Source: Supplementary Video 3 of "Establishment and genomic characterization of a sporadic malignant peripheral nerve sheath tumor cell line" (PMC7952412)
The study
The authors derive a new human cell line, 2XSB, from a sporadic malignant peripheral nerve sheath tumor (a Schwann cell-lineage sarcoma) removed from the right brachial nerve of a 57-year-old woman without neurofibromatosis type 1. They describe its morphology, growth and genome.

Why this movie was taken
It is one of three live-cell movies that form part of the basic description of how 2XSB cells behave in culture. No drug treatment is described for it. It is a single panel: a transmitted-light image showing overall cell shape, overlaid with fluorescently labeled nuclei, shown in orange (the paper does not name the nuclear label). Cells were imaged with a 20x objective in a temperature-, humidity- and gas-controlled chamber; the methods give one image every 7 min for 24 h. The file has 171 frames; no clock or scale bar is seen in the frames checked, and the exact period covered is not stated.

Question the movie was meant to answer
How do individual 2XSB cells and their nuclei behave over time in culture, including movement and any division?

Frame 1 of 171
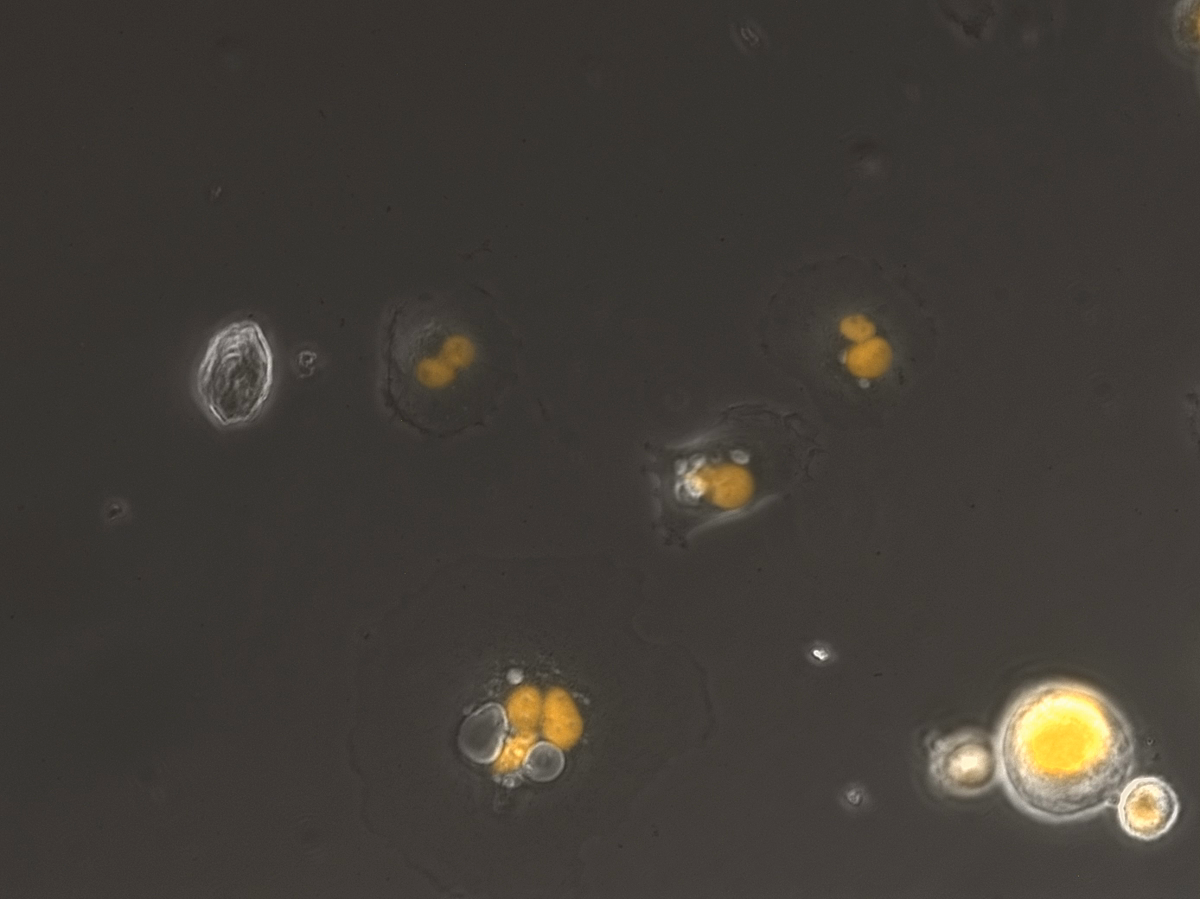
These are 2XSB cells, a human sarcoma line of Schwann cell lineage, growing sparsely on a flat substrate. An adherent cell of this kind normally spreads by pushing out a thin, actin-driven lamella and gripping the substrate through adhesions. To divide, it usually rounds up, condenses its chromosomes and splits in two. The nuclear label follows the DNA-containing compartment, so the movie can test whether these cells migrate, divide cleanly or missegregate their chromosomes.

At the start, four cells are well spread, with lamellae so thin that their ruffled margins barely show. Three of them hold paired, waisted or multiple nuclear bodies instead of one smooth oval nucleus; the central cell's nucleus is partly hidden by refractile vesicles. The largest has at least three, crowded among big phase-lucent vacuoles. Such nuclei probably reflect earlier failed cytokinesis or missegregation, common in genomically unstable tumors, although one still frame cannot separate true multinucleation from deep lobing.

A giant rounded cell sits beside two small round bodies. Its label is intense and broad, partly because a thick, rounded cell stacks more signal and scatters more light. It could be in mitosis, loosely attached or dying; no chromosome plate is resolved. The small neighbors may be separate cells or fragments. Whether the giant cell divides, respreads or breaks down is the key thing to watch.

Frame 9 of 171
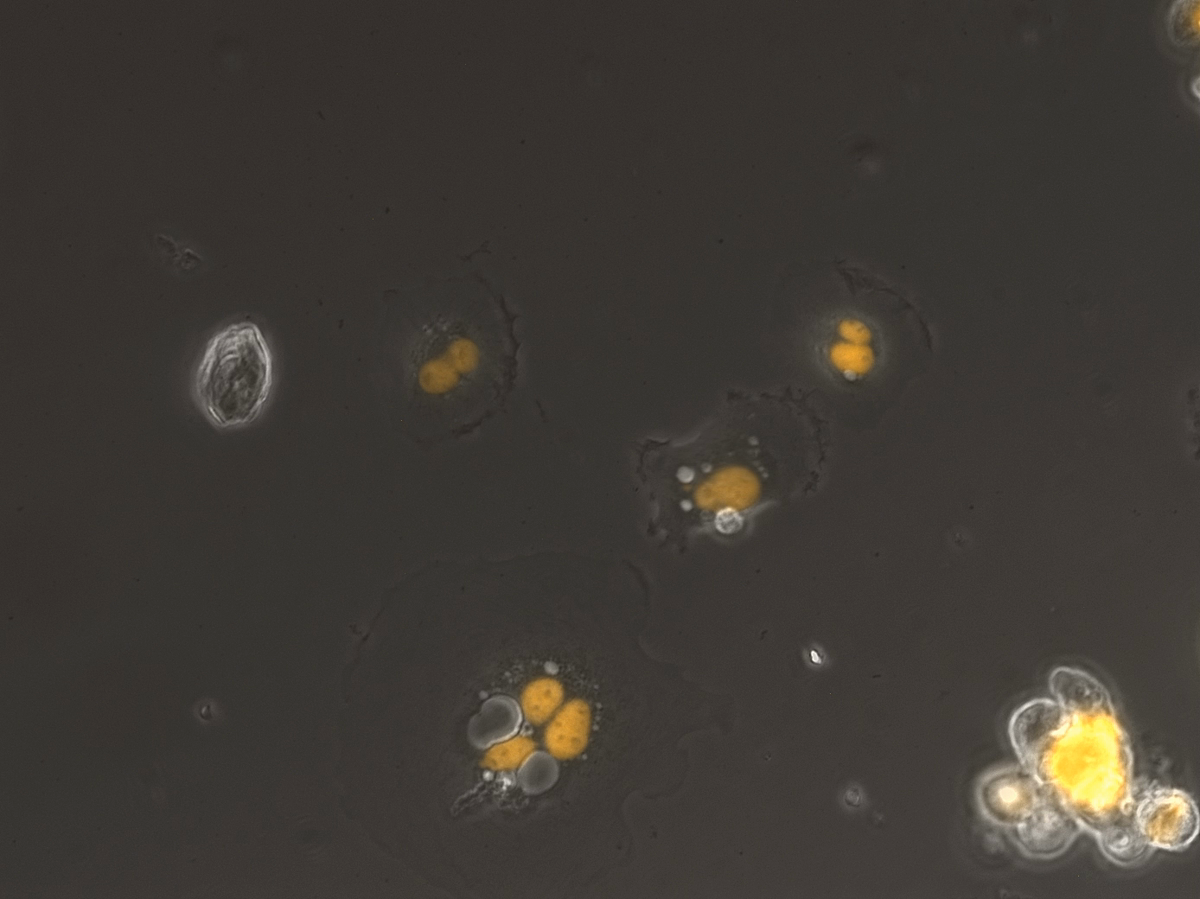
The giant rounded cell has lost control of its smooth outline and is now blebbing violently. It stays nearly round at first, its lower margin then spreads and bulges, and large clear blebs erupt late in the interval. Blebs form when actomyosin squeezes cytoplasm out where membrane has detached from the cortex. The label has become a ragged but still single mass, with no separated chromosome sets or cleavage furrow. Apoptosis could do this, but so could mitotic exit: in the study's other movies of this line, dividing cells also bleb and bulge as they split. Fragmentation or respreading would decide.

The spread cells remain alive and active. In the two smaller upper cells, ruffles shift around the margin while the nuclei barely move, so protrusion has no lasting front to drive migration. The central cell flattens as its vesicles scatter. In the largest cell, three nuclei now stand clearly apart, each with darker spots that are probably nucleoli, which favors true multinucleation over deep lobing. They have also turned together by almost 20 degrees clockwise.

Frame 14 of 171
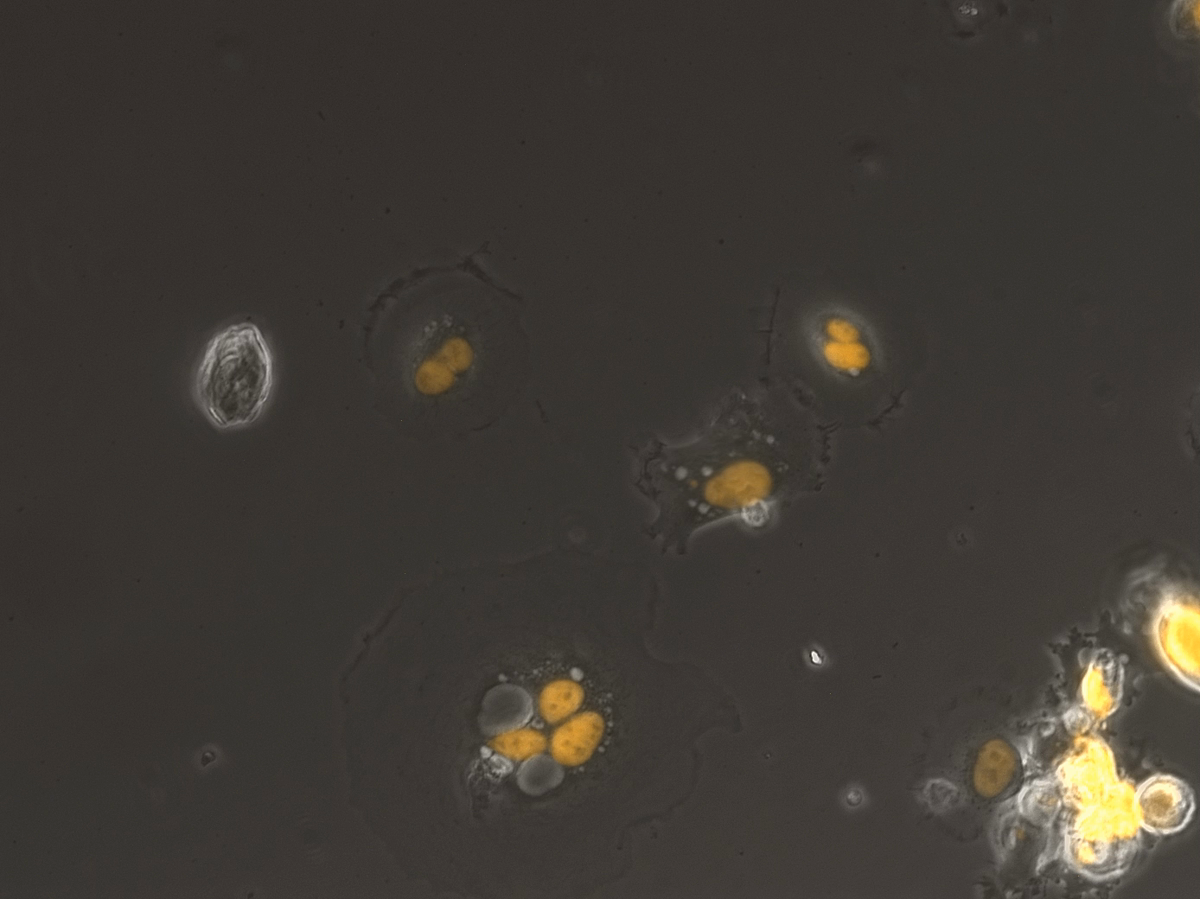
The giant cell is now partitioning and beginning to regain contact with the substrate, which argues against apoptosis. At frame 10 its labeled mass stretches, and by frame 12 one end is drawn through a narrow neck into a small lobe, while dark ruffles spread from that end. Ruffling needs adhesion and organized actin assembly, unlike simple breakdown. Daughter cells in the study's other movies also ruffle from their far ends while a thin neck still joins them. One small round neighbor flattens over a few frames, revealing a smooth oval nucleus within a thin lamella, so it is a living cell.

Disordered, unequal cytokinesis with blebbing, perhaps after multipolar mitosis, would fit. However, no chromosome separation was resolved, the neighbor was already separate at the start, and a clump of cells respreading remains possible. Another bright, rounded cell is entering alongside.

In the isolated upper-left cell, a ruffle travels clockwise around the margin while the nucleus moves little. Actin protrusion is probably propagating laterally as a wave, without a stable front to carry the cell forward. In the central cell's upper neighbor, ruffles come and go without a clear direction.

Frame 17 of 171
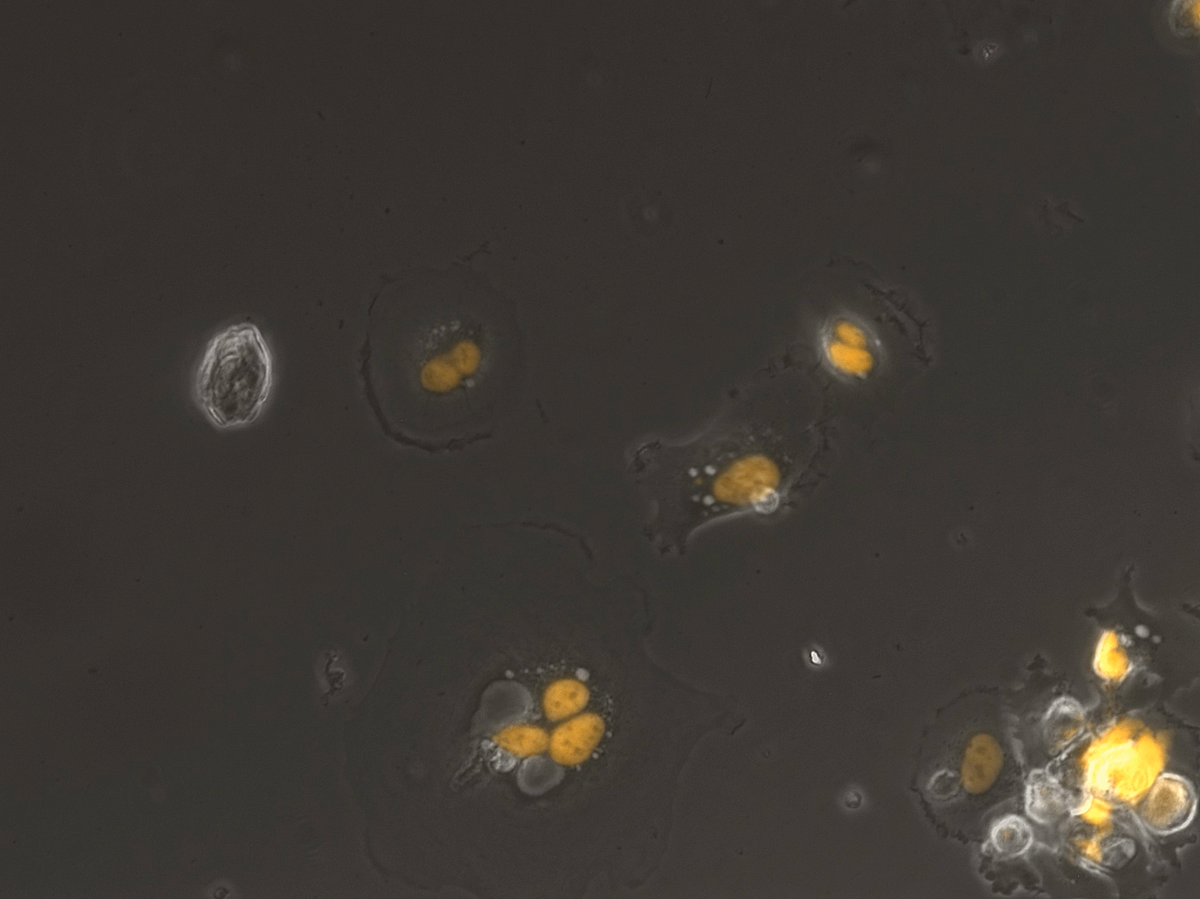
The giant cell's unequal partition is nearly complete, and its small lobe now behaves like an attached cell. The neck to the main mass thins from a labeled bridge to a faint strand, while the lobe's dark, irregular fringe becomes a tapered lamella pointing away. Actin-driven protrusion gripping the substrate probably helps pull the two apart. The larger mass stays thick and ringed by blebs, opening into lobes only along one edge, and by frames 16 and 17 a second labeled portion is coming off its lower side. The partition is therefore into at least three unequal parts. The strand could be a cytokinetic bridge or a tether between cells leaving a clump; without visible chromosome segregation, I cannot be sure this is division. The oval-nucleated neighbor keeps spreading and ruffles around a wider margin.

The bright rounded arrival loses its thick, bright body at the edge of view by frame 17, where a dark ruffle appears in its place, so it is probably attaching and spreading just outside.

In the isolated cell, the ruffle passes from its right side to the bottom and on around, so it continues clockwise.

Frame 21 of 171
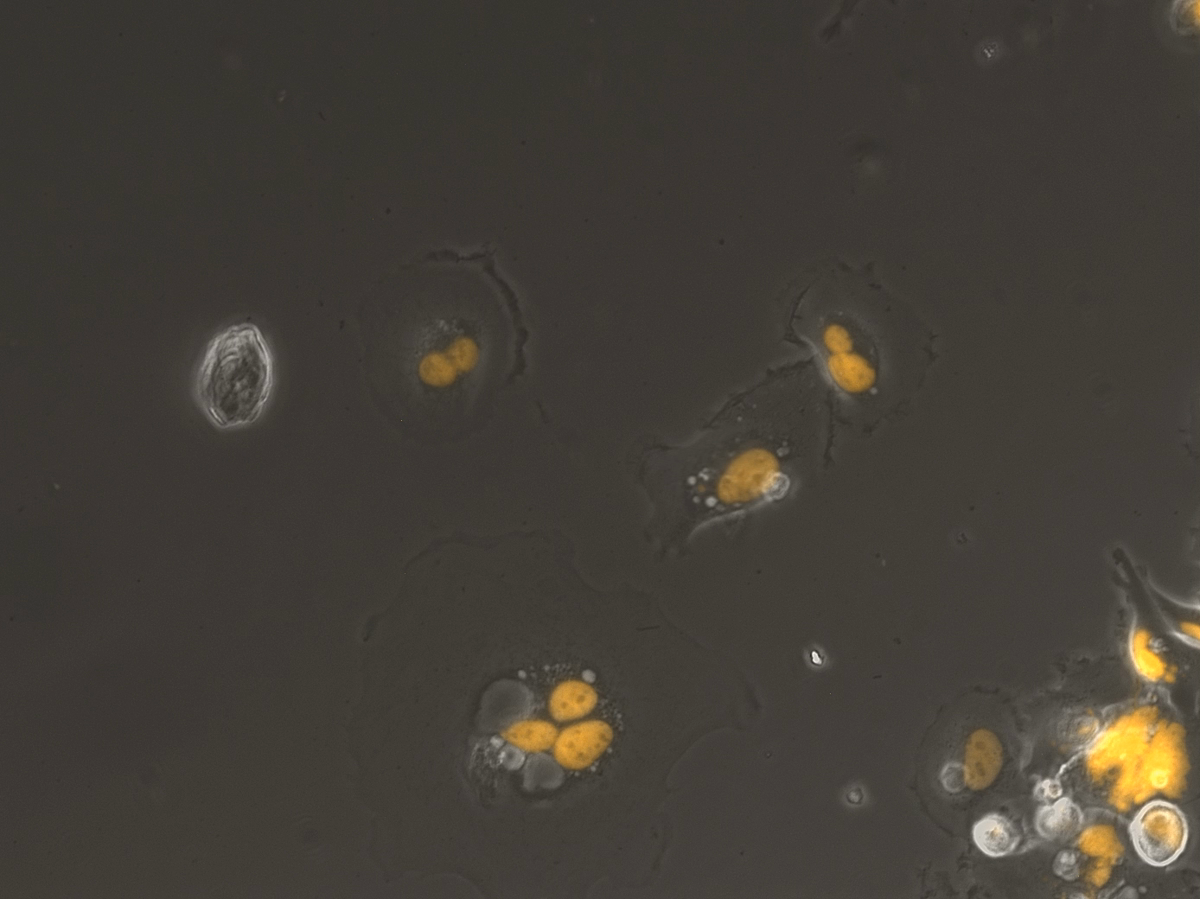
The giant cell's main mass is now flattening. From frame 18 to 20 its dense labeled ball opens into a broad, clumped, multilobed mass amid thin cytoplasm, as blebs around it shrink. Renewed attachment and cortical recovery probably drive this, favoring a living polyploid or multinucleate cell over simple death. The lower labeled portion now lies clearly apart. By frame 21 the upper lobe, main mass and lower portion hold roughly 13, 71 and 16% of the labeled area, so nuclear material is shared very unequally. Multipolar or failed cytokinesis would fit, though clump dispersal remains possible.

The upper lobe moves away, beside a long process whose far border runs to the edge of view, so its owner is unclear. Its nucleus bends into a crescent around vesicles, probably deformed by crowded cytoplasm and traction. A labeled, elongated nucleus appears beside it at the edge, probably the rounded arrival now respread.

In the isolated upper-left cell, the ruffle advances steadily clockwise through about half a turn in four frames: a laterally traveling actin wave fits, with its nucleus nearly stationary. The central cell spreads toward its upper neighbor, and their lamellae appear to meet.

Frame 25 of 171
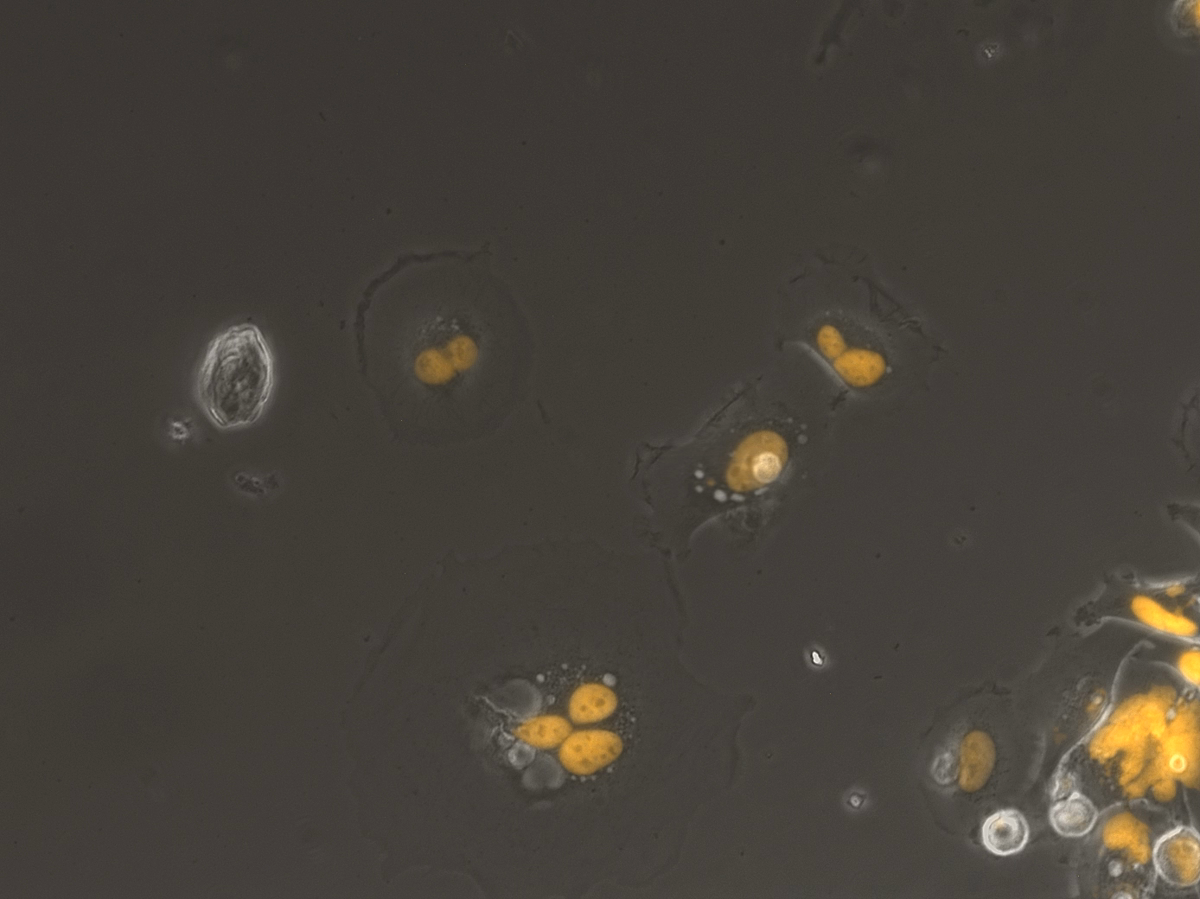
The giant cell is consolidating its attachment rather than breaking down. Its labeled mass stays bright but opens into deeper lobes, while blebs dwindle around it and a broad, thin lamella spreads toward the oval-nucleated neighbor, although cell borders overlap here. Small labeled specks persist beside the mass; they could be micronuclei or trapped debris. The main mass shows no furrow or separating chromosome sets, so multilobed or multinucleate respreading fits better than ongoing mitosis. The lower labeled portion flattens separately beneath it, as another attached cell. Two bright round bodies remain where the giant cell's blebs had been.

The crescent-nucleated cell shifts out toward the edge of view as the newcomer, with a smooth, elongated nucleus and a small satellite body, moves in. The newcomer now clearly carries the long process.

In the isolated upper-left cell, the ruffle continues clockwise past the bottom to the opposite side, supporting a circulating actin wave. The cell touching the central one now ruffles mostly on its far side, and its paired nuclei rotate slightly. Contact may be suppressing protrusion locally, but a passing wave could look similar.

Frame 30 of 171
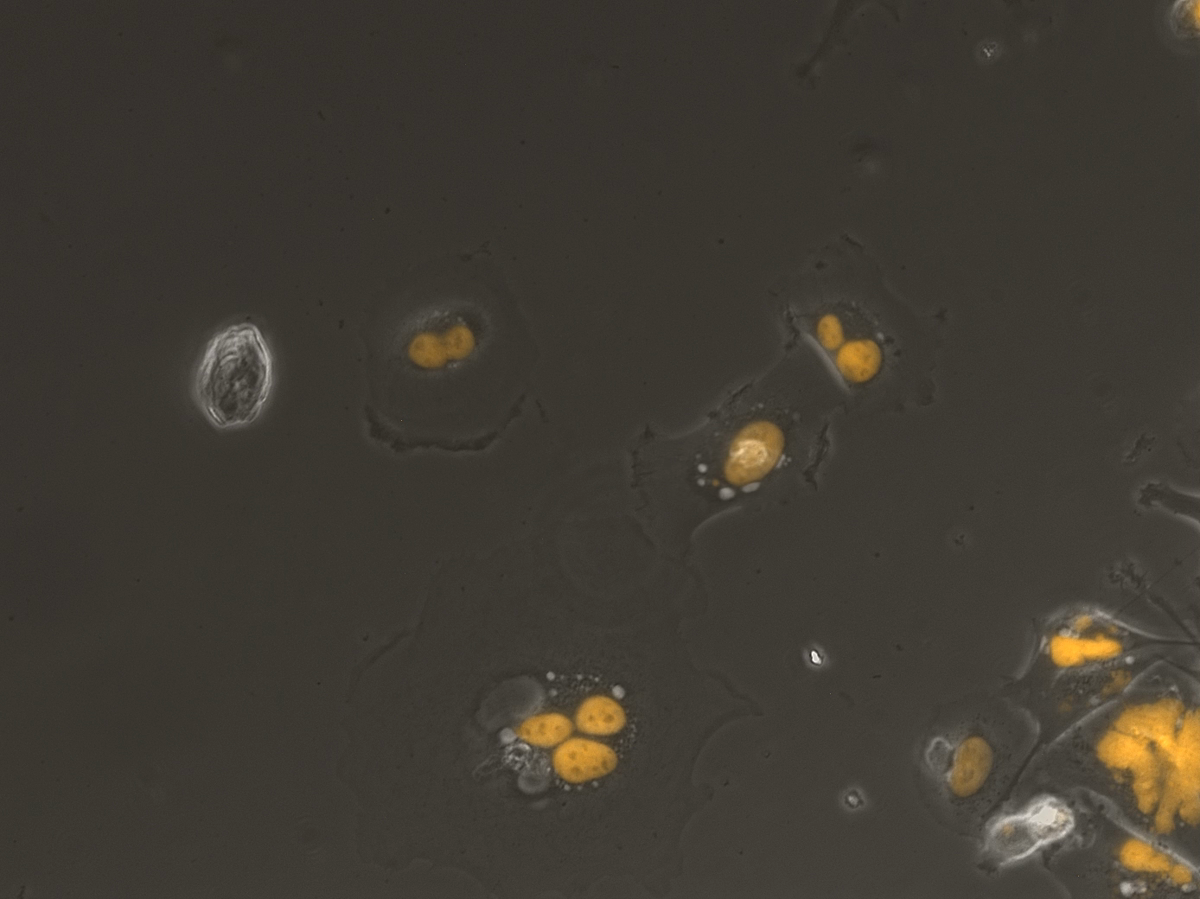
The newcomer is now migrating inward, apparently squeezing between the giant cell and its oval-nucleated neighbor. Its nucleus advances over several frames and changes from a smooth sausage to a knobbed, indented body, while thin strands trail behind. These are probably retraction fibers left as actomyosin pulls in the rear, with crowding and traction deforming a pliable nucleus. The giant cell's label stays broad and many-lobed, with no chromosome separation, so it still looks like a respread, abnormal nucleus. The two bright round bodies beside it drift together, and by frame 30 they begin to lose their round outlines against each other. Each holds only faint specks of label, so small cells or cytoplasmic fragments shed during the blebbing are both possible.

In the isolated upper-left cell, the ruffle sweeps clockwise through roughly two-thirds of a turn in five frames. If frames are 7 min apart, one circuit takes nearly an hour, so the wave persists without net migration. Ruffles now also appear near the contact between the central cell and its upper neighbor, weakening my suggestion of local contact suppression.

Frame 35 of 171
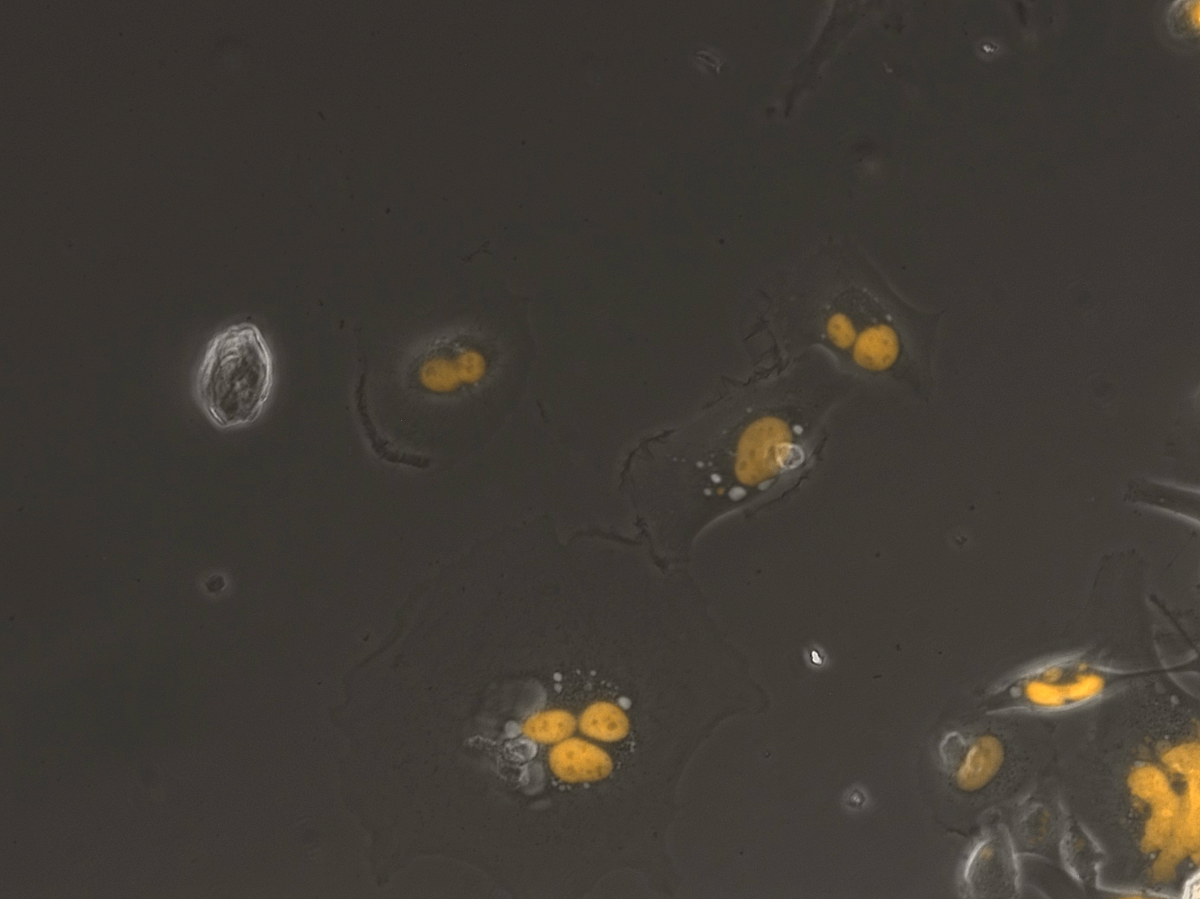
The newcomer is settling into a narrow, bipolar shape rather than continuing to squeeze inward. By frames 32 and 33 its body draws down toward the oval-nucleated cell and becomes a bright-edged spindle pulled between opposite processes. Its nucleus lengthens along the same axis, so adhesion at both ends and actomyosin tension are probably stretching it. The giant cell's multilobed nucleus shifts toward the edge of view, still without separating chromosomes.

The apparent single mass beside them turns out to be several small bodies. By frames 31 and 32 they part into one ringed sphere and two flattened, clear-edged pieces, each with faint specks of label, and at frame 35 the sphere flattens too. They attach and spread separately, so they are motile cytoplasmic fragments or very small cells, not one dying cell.

In the central cell, a bright refractile body moves from over the nucleus to its edge, while ruffles meet the largest cell's margin. The isolated cell's ruffle lingers below before edging left, so the circuit is not steady; its nucleus also drifts modestly toward the ruffling lower side.

